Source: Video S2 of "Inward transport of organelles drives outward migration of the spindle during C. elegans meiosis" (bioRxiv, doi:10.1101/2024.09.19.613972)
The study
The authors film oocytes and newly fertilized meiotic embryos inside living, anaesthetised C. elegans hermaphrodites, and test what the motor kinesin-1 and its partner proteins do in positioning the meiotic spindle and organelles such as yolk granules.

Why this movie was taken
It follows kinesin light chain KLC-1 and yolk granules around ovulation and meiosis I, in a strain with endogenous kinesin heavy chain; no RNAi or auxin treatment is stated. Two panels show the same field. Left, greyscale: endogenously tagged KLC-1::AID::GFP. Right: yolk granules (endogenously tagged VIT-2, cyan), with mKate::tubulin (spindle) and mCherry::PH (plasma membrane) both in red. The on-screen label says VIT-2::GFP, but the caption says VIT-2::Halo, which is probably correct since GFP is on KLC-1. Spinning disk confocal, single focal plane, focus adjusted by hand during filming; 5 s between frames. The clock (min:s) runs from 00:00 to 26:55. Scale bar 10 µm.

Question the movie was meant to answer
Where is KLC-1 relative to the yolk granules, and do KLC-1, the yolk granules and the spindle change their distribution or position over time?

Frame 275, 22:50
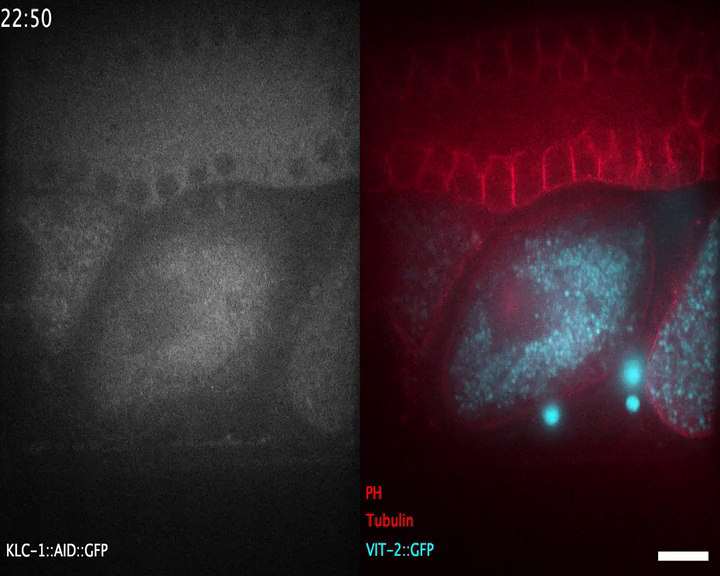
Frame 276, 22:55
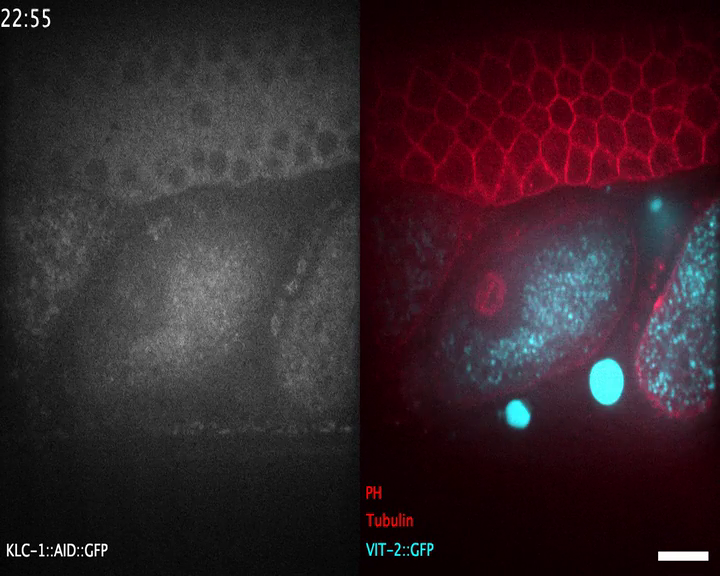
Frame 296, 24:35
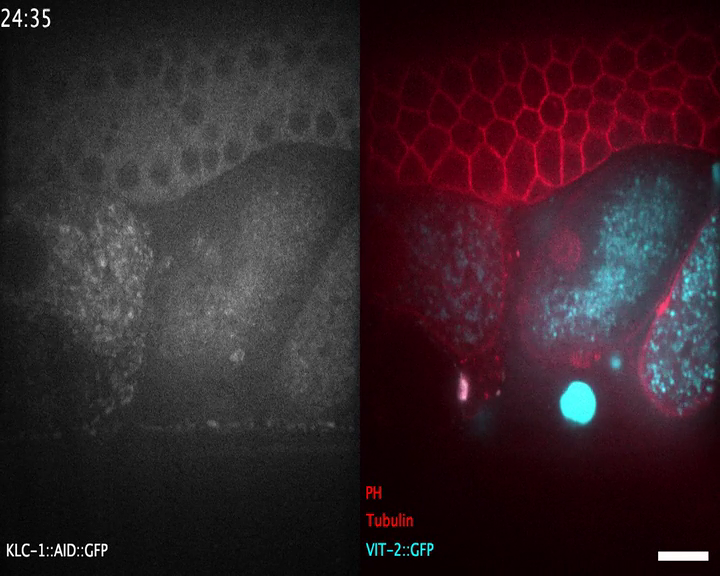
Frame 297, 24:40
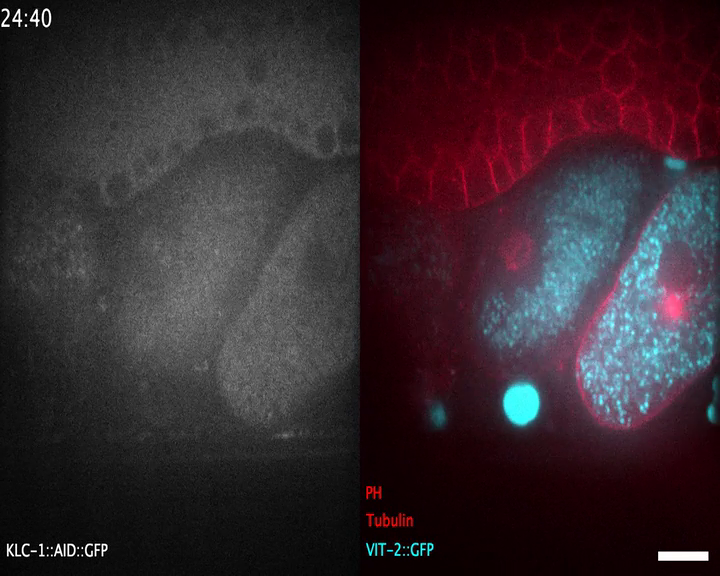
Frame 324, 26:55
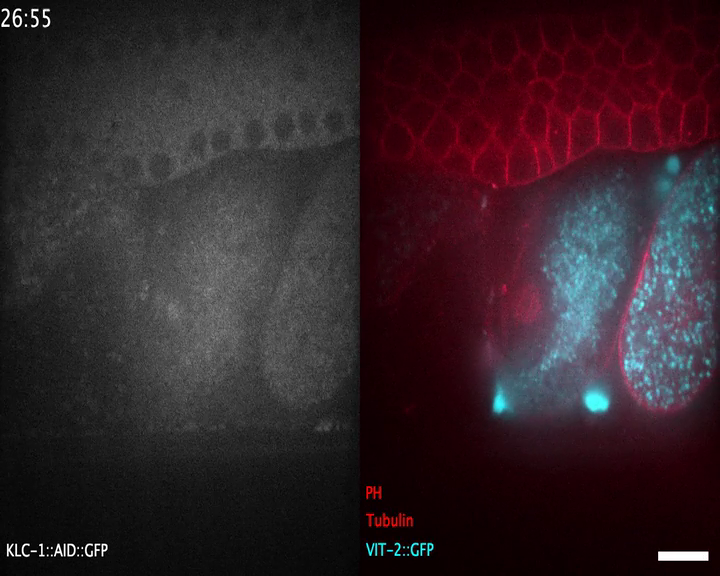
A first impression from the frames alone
Short KLC-1 bars appear on the spindle only after its match with yolk has fallen. Seen: from about 24:25 two to four short foci lie across the compact spindle, persist through refocusing and follow it, with little VIT-2 counterpart. None was evident on the in-focus spindle at 22:55. Established from cited work: KLC-1 moves to spindle microtubules and the metaphase I midzone. New here is the apparent lag of minutes between loosening from yolk and appearing on the spindle, which suggests a separate loading step rather than direct handover. Caution: elongated granules just distal to the spindle (25:20) look similar in shape, so some bars could be overlying granules.

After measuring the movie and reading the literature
Motor light chain on egg spindle, no lag
In the one egg filmed, short bars of the motor protein KLC-1 do lie on the meiotic spindle, but faint ones can already be seen at 22:55 and the strong ones appear at about the time KLC-1 measurably leaves the yolk, so no delay is shown, and the spindle location itself is already published.

The tests that would settle this cannot be run here: an untagged control, a z-stack with a midzone marker, and a second KLC-1 oocyte. One that could be run, KCA-1 in Video S1, was negative: spindle streaks exceed all control windows in 0 of 6 time bins. Everything below concerns one oocyte.

Kinesin light chain KLC-1 rides on yolk granules before ovulation. The first reader saw KLC-1 bars on the meiosis I spindle from 24:25, none at 22:55, and inferred a loading step minutes after release from yolk.

The late bars are real. Seven of eight time bins after 24:25 show two or three foci in or at the edge of the tubulin outline and the last shows one. Their peaks beat 20-24 of 24 control windows, and all 24 at 24:40-25:05. They have no VIT-2 counterpart and exceed predicted bleed-through many-fold. The leftmost focus could be an overlying granule.

The absence at 22:55 does not hold up, though the evidence is moderate. Registered averages show two foci in all three bins from 22:55 to 23:50. Pooled, they reproduce better than the control medians (odd/even 0.83 against 0.48; halves 0.57 against 0.23), but one control window reaches 0.64 for halves, no single bin beats every control, and at 24:15 the peak ranks only 10 of 24. At 20:10-20:45, with sharp tubulin, no focus passes threshold. Between about 21:00 and 22:50 the spindle is blurred, so onset is unknown.

The yolk half also fails. The raw KLC-1/VIT-2 correlation declines through ovulation, but signal is being lost too. With the frozen camera pattern removed and reliability corrected, the match stays level until about 24:35, drops at 24:40 and is about half by 25:25. That is when the bars become strong, so no lag of minutes is seen. A manual refocus at 24:40 may contribute to both changes, so I do not claim the reverse order either.

The source text describes release to filaments, not spindle loading. Its Fig. 2E shows the foci unlabelled; Fig. 1G and 1I show none that are evident. The same laboratory later reported KLC-1 and KCA-1 in the metaphase I midzone, moving from yolk to spindle microtubules during ovulation in 10/10 sequences each.

Verdict: a true spindle signal, already known; the claimed lag is unsupported. The midzone identity, the source of the protein and gradual loading are inference.

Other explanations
1. Separate loading step minutes after yolk release (first reader): about 8%. Faint earlier bars and a corrected yolk fall only from 24:40 argue against it; it survives if the 22:55 foci are noise and yolk release really began at ovulation. 
2. Overlying distal granules explain all bars: about 5%. Such granules are seen at 25:05-25:25 and may supply the leftmost focus; the two inner bars stay in the tubulin outline. 
3. Red bleed-through: about 2%; the brightest early tubulin has almost no grey signal. 
4. Autofluorescence or cytosol between chromosomes: about 8%. Mean signal inside the spindle is 4-8 grey levels above its surround, unlike simple exclusion, but there is no untagged control. 
5. Focus alone makes bars grow and yolk match fall at 24:40: about 50% for that detail; not separable in one plane, and it removes any ordering claim in either direction.

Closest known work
PMC12475937 (Do, Aquino, McNally 2025; opened in full): KLC-1::AID::GFP and KCA-1::AID::GFP in the metaphase I spindle midzone, 'transferred from yolk granules to spindle microtubules during ovulation (10/10 time lapse sequences each)'. Same tags, laboratory and structure; its figure could not be viewed, and it gives no minute-by-minute order. Left as new: only a rough order of events in one oocyte, which is confounded by focus. PMC13692239 (2026 preprint; passages): KCA-1 and KLC-1 still on vesicles just after ovulation 'before switching onto filaments'; fits late yolk release. PMC12598504 (passages): yolk-granule location only. PMC12077383: tried, not open.

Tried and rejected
First automatic track jumped to other red spots; replaced by anchored, red-registered tracking. Cross-time persistence gave mixed results: 0.49-0.56 for 22:55-23:45 against control medians 0.44-0.45, and only 0.22 for obvious bars 306-309 against 318-321, so it fails its positive control and is not used. Gonad grey-red correlation of 0.42-0.49 is confounded by nuclei dark in both panels. Raw yolk correlation alone is a poor clock, as it falls with signal; corrections above 1 (motion and low reliability, lag 2) show its limits. My earlier statement of weak repetition in Video S1 is withdrawn after adding controls. Micron sizes from a check are not quoted because panels look horizontally squeezed.

